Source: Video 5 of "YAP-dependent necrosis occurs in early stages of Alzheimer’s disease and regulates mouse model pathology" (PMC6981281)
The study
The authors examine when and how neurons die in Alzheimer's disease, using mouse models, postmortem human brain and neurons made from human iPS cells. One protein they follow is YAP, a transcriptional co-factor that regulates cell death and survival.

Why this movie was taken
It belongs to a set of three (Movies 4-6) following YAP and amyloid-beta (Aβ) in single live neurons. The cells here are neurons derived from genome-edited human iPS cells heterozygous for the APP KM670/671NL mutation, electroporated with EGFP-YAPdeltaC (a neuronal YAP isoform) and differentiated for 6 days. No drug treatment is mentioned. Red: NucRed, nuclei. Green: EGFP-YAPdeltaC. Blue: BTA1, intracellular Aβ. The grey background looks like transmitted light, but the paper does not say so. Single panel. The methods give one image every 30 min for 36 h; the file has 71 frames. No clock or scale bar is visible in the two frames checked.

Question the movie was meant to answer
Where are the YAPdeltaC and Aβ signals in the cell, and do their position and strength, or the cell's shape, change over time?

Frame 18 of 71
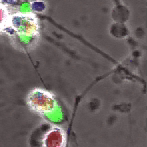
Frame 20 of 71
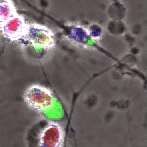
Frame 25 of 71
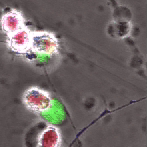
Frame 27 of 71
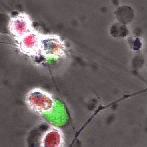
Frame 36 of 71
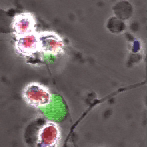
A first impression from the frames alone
YAPdeltaC leaves the whole nuclear half of the cell, including its Aβ-bearing cytoplasm, and stays behind a sharp boundary. Seen: the lobe appears around frame 15. By frames 25-36 almost no YAPdeltaC remains over NucRed or in the BTA1-positive patch on the far side, and this holds to frame 71. The nuclear half keeps a bright phase halo while the lobe is flat and halo-free. Known: export from the nucleus into continuous cytoplasm should leave soluble reporter around the nucleus as well as in the lobe. Inference: the cell may have split into two poorly mixing compartments, for example a cytosol-filled balloon beside a condensed, organelle-packed nuclear half. That would be a loss of cytoplasmic continuity or a packing effect, not simple nucleocytoplasmic shuttling. The halo could hide a thin perinuclear pool, so this is not settled.

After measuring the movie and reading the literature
YAP drains into one balloon as neurons die
In four of four dying neurons checked, green-tagged YAP collected in a smooth balloon on one side of the cell while the nucleus lost it, as the source paper already shows; whether the balloon is swollen endoplasmic reticulum, as the authors say, or ordinary cell fluid was not tested.

What decides the explanation was not tested: no opened movie combines YAP with a membrane or ER marker, a free fluorescent protein, z-sections or bleaching recovery.

Seen: in four of four ballooning neurons, across three of three YAP movies opened, green YAPdeltaC fills a smooth lobe while the nucleus dims. Three of the four were measured. In the lower cell of this movie the nuclear index falls from 95 to 10 in four hours, half-life about 1.2 h, while the lobe stays bright and its area grows about threefold. Draining is slower elsewhere: the nucleus/lobe ratio stops near 0.25-0.31 in Movie 4 at 12-15 h and is 0.13 in Movie 6 at 20 h.

The first reader's claim about the Abeta-bearing cytoplasm holds less well. In the lower cell the BTA1 patch loses most green by frames 18-19, yet at 25-36 it is still about 15 units above neighbouring cells without green, and a few nuclear pixels are also raised. It reaches the neighbours' level only at about frames 54-71, when few BTA1 pixels remain. In Movies 4 and 6 the patch index stays positive, without a neighbour floor to judge it, and Fig. 8b keeps greenish spots beside the aggregate. So loss from the Abeta patch is supported in one cell and unproven in others. Unclipped halo pixels match neighbours, which argues against a strong hidden pool, not a faint one.

Inferred: the nucleus continues losing signal after the lobe appears in three of three measured cells, so complete sealing from the start is unlikely, though bleaching and projection are not separated. I favour a cytosol-filled necrotic balloon (about 50%): the lobe is even and smooth, and in the one ER-Tracker cell measured it is low in dye. This cell carried no YAP reporter. The authors' ER balloon (about 30%) remains open because Fig. 6b shows an ER-Tracker rim, and a membrane dye would leave a swollen ER lumen dark too.

The main event is in the source paper: text, Fig. 8b and Fig. 8c say YAP moves to the balloon while Abeta aggregates remain, citing Movies 4-6. The nearest other opened papers are PMC8251586, where amyloid is said to trap YAP in ER, and PMC10611922, where dying macrophages lose soluble protein but keep organelles. What is left is a three-cell kinetic comparison and an untested question about what the balloon contains. Supplements were read by keyword only and their page images, like Figs 1-5, 7, 9 and 10, were not opened.

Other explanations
1) Authors' reading, ballooned ER receiving YAP: about 30%. For: ER-Tracker rim (Fig. 6b), calnexin/YAP staining (Fig. 8d), swollen ER by EM (text). Against: needs ER membrane damage to admit YAP; neither movie type carries both YAP and an ER marker. 2) Two sealed compartments from the start: about 10%. For: nucleus/lobe difference persists for hours. Against: nucleus goes on losing signal after the lobe forms, in 3 of 3 measured cells, though bleaching could add to this. Later sealing is undecidable. 3) Regulated nuclear export alone: about 5%; the emptying of the BTA1 patch is against it in one cell, but residual signal in other cells is not. 4) Display artefact or hidden perinuclear pool: about 5%; neighbours and halo pixels argue against a strong pool only. 5) Bleaching alone: below 5%; lobe stays bright while the nucleus darkens in the same frames.

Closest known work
Nearest, opened: PMC6981281 (source) reports the same event in the same movies; what is left is the kinetic comparison in 3 cells and the untested question of what fills the balloon. PMC8251586 (opened): same group, amyloid 'traps YAP in ER'; no partition test. PMC5341362 (opened): TRIAD in Huntington's disease, enlarged ER and vacuoles without organelles by EM; no live YAP. PMC10611922 (opened): pyroptotic macrophages lose soluble proteins but keep organelles; similar separation, different cells, release to medium rather than balloon. PMC11012149 (opened): search words matched only its references. Abstract only, not opened: PMC3513597 (oncosis and blebbing), PMC10329692 (blebbing neuronal cells).

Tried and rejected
Strong halo-hidden pool: not seen in unclipped pixels. Binary overlay: rejected, indices take many levels. Movie 6 exponential fit: discarded, unconstrained (89.6 h, offset -446). Movie 4 rupture (frames 58-61) as a connectivity test: uninformative, nucleus already 5, then 1-3. Fig. 6e as free-EGFP control: unreadable. Total-signal conservation: not usable because of clipping. My earlier statements that the BTA1 patch was at the control level by frames 25-36, and that lasting YAP trapping is ruled out, are withdrawn.

